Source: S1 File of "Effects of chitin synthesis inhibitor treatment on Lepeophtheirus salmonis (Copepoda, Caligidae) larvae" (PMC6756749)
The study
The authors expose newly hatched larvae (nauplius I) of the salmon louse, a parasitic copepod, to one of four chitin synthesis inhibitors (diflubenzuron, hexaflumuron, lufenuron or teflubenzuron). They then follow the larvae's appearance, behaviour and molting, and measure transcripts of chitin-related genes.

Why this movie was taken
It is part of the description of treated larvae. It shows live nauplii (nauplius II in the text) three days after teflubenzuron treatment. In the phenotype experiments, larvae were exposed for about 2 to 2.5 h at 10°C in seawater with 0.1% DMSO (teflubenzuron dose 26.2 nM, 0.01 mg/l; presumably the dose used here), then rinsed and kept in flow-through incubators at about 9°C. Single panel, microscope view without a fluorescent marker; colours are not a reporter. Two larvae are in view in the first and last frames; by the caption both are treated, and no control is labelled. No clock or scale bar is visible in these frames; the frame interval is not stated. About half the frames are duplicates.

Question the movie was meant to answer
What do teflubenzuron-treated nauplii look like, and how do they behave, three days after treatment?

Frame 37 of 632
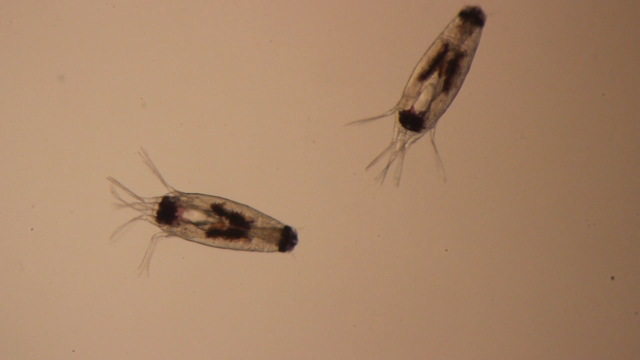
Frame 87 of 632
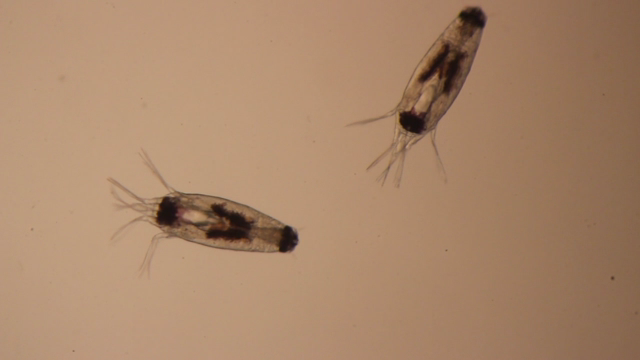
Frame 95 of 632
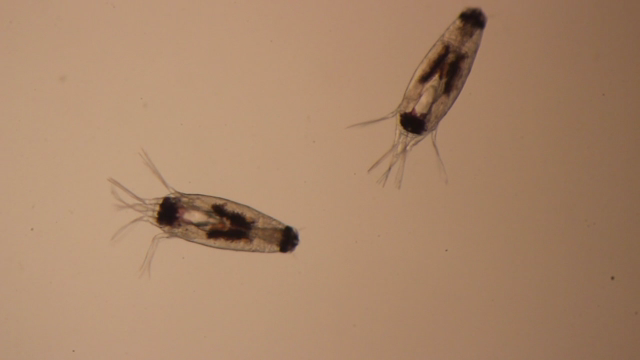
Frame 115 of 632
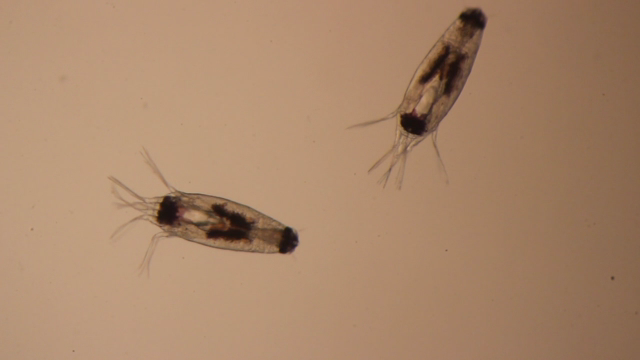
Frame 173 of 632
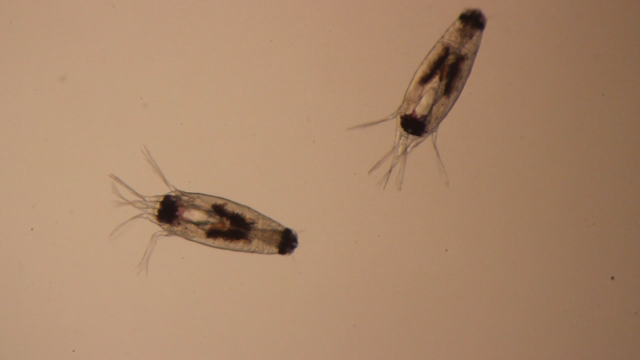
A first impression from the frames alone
The ineffective limb flicks recur almost rhythmically, as if paced by an internal oscillator. The notes list visible or probable flicks at frames 35, 93, 151, 199, 245, 325, 389, 445, 503, 553 and 619. The gaps are 58, 58, 48, 46, 80, 64, 56, 58, 50 and 66 frames, a mean of about 58 with a spread of about 10. Random twitches should scatter much more widely. The notes call the flicks scattered, but the series looks quasi-periodic. Inference: a slow central motor rhythm may still be running and producing one weak stroke per cycle where a swimming burst would normally follow. An outside periodic disturbance could also pace it. Four of the eleven events are body steps with no moving limb caught, two others are faint, and the sample is short.

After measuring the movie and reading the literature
A nearly motionless louse larva twitches almost regularly
In the only movie, one of two drug-treated salmon louse larvae jerks 11 times at fairly even spacing, but its limbs measurably move in only 9 of those jerks and the spacing of those 9 is much less even, so an internal clock is not shown.

Controls, more animals and a known frame interval are all missing, and the limb measurement came out partly against the claim.

Two salmon louse nauplii treated with teflubenzuron three days earlier lie almost still. The paper says such larvae show little or no activity and cites this movie. The first reader noted that the remaining flicks of one larva look evenly spaced.

The body jerks are real. Tracking the head and tail pigment of the upper-right larva, without using the listed frames, gave exactly 11 steps over a broad threshold range, at the listed times. But calling all of them limb flicks goes too far. After removing body movement and background, the limbs themselves move in 9 of 11, and blur is visible by eye in 6. The limbs return to the same resting pose and the body is displaced by up to about 3 pixels, forward in 9 of 11.

The series as a whole is not imposed from outside. A speck on the dish stays put, and the neighbour shows no limb event and no speed change at the events. Two events are doubtful: number 2, at frame 93, falls in a slow disturbance that moved both larvae, and number 7, at 389, is a half-pixel backward shift landing on a compression keyframe.

Those two matter. With all 11, the spacing has a coefficient of variation of 0.17-0.20, far below chance for random events or for random events with a dead time up to half the mean interval. Without either one it is 0.34-0.36; with only the 9 limb-confirmed events it is 0.41, which a modest 20-frame dead time explains. Strokes are too brief to be caught in every frame, so the two could still be genuine, but that is an inference.

An internal oscillator is therefore not shown. Even the full series fits a random process with a long recovery time, a strict clock is unsupported, and step size does not track interval. Gut pacing is effectively untested. That each flick stands in for a missing swimming burst is speculation, since no control was filmed.

The paper does not report the timing, and I found none that does for louse nauplii. Brief jumps out of rest are ordinary in other copepod nauplii (PMC3480368). What is left as new is a possible regularity in one of two larvae. Several minutes of treated and control larvae at a known, faster frame rate would settle whether it exists.

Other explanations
1. Random triggering with a recovery (dead) time, about 0.55. For: dead time 40-46 frames reproduces the full 11-event series (p 0.09-0.42; log-likelihood -35.2 versus lognormal -36.1, gamma -36.3, though the dead time is fitted at the shortest interval, which favours it); for the 9 limb-confirmed events a dead time of only 20 frames suffices (p 0.09). Against: the full series needs a dead time of 70-80% of the mean interval. 
2. Slow internal oscillator, about 0.25. For: CV 0.17 over 11 events, autocorrelation peaks. Against: CV 0.41 over 9 limb events; no strict clock (phase concentration no better than reshuffled intervals, p 0.23), no serial correlation (-0.10), step size unrelated to intervals (p 0.19, 0.57). 
3. Outside vibration or flow as the pacer, about 0.05 for the series. Against: neighbour and speck do not step. For: it plausibly contributed to event 93. 
4. Codec or frame-timing artefact, about 0.03 for the series, more for event 389, which sits on a keyframe. Uneven playback cannot be excluded without a clock. 
5. Gut or body-muscle contraction as pacer, about 0.1, effectively untested: body-aligned interior residuals showed no 58-frame peak (autocorrelation about -0.2 in five patches) and no motion above background between events, but the measure had no positive control and its high-pass filter biases that lag. 
6. Drug effect versus ordinary rest: not testable.

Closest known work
Nearest: PMC3480368 (passages opened): nauplii of three free-living copepods jump out of motionless sinking, with beat cycles of tens of Hz or more. Same: brief appendage strokes separated by rest. Differs: no parasite, no drug; passages read give no between-jump regularity. 
PMC6756749 (opened): same movie; reports little or no activity, not its timing. 
PMC3483301 (passages opened): attack jumps for feeding; no spacing statistics in passages read. 
PMC10336373 (passages opened): swim-and-sink in adult copepods; no regularity result in the passage read. 
PMC7828418 (passages opened): chitin synthase 1 knockdown lice unable to swim, synthase 2 knockdown without gut peristalsis; adult or pre-adult females, no limb rhythm. 
PMC10579435 (passages opened): peroxidase knockdown larvae lose coordination and swimming; no rhythm. 
PMC8136749 (keyword passages): nothing relevant. 
PMC6432657 (search opening only): crab heart and stomach rhythms. 
Left as new: only the possible even spacing of single weak strokes, in one larva.

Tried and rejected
Stage vibration, codec cycle and duplicates as pacers of the whole series. Frames 295 and 549 as extra events; 549 disappears once background is regressed out. Strict clock. Step size versus interval, none found. Flicks in the neighbour: 0 at 5 SD with the same limb measure. Gut motion as pacer: inconclusive.

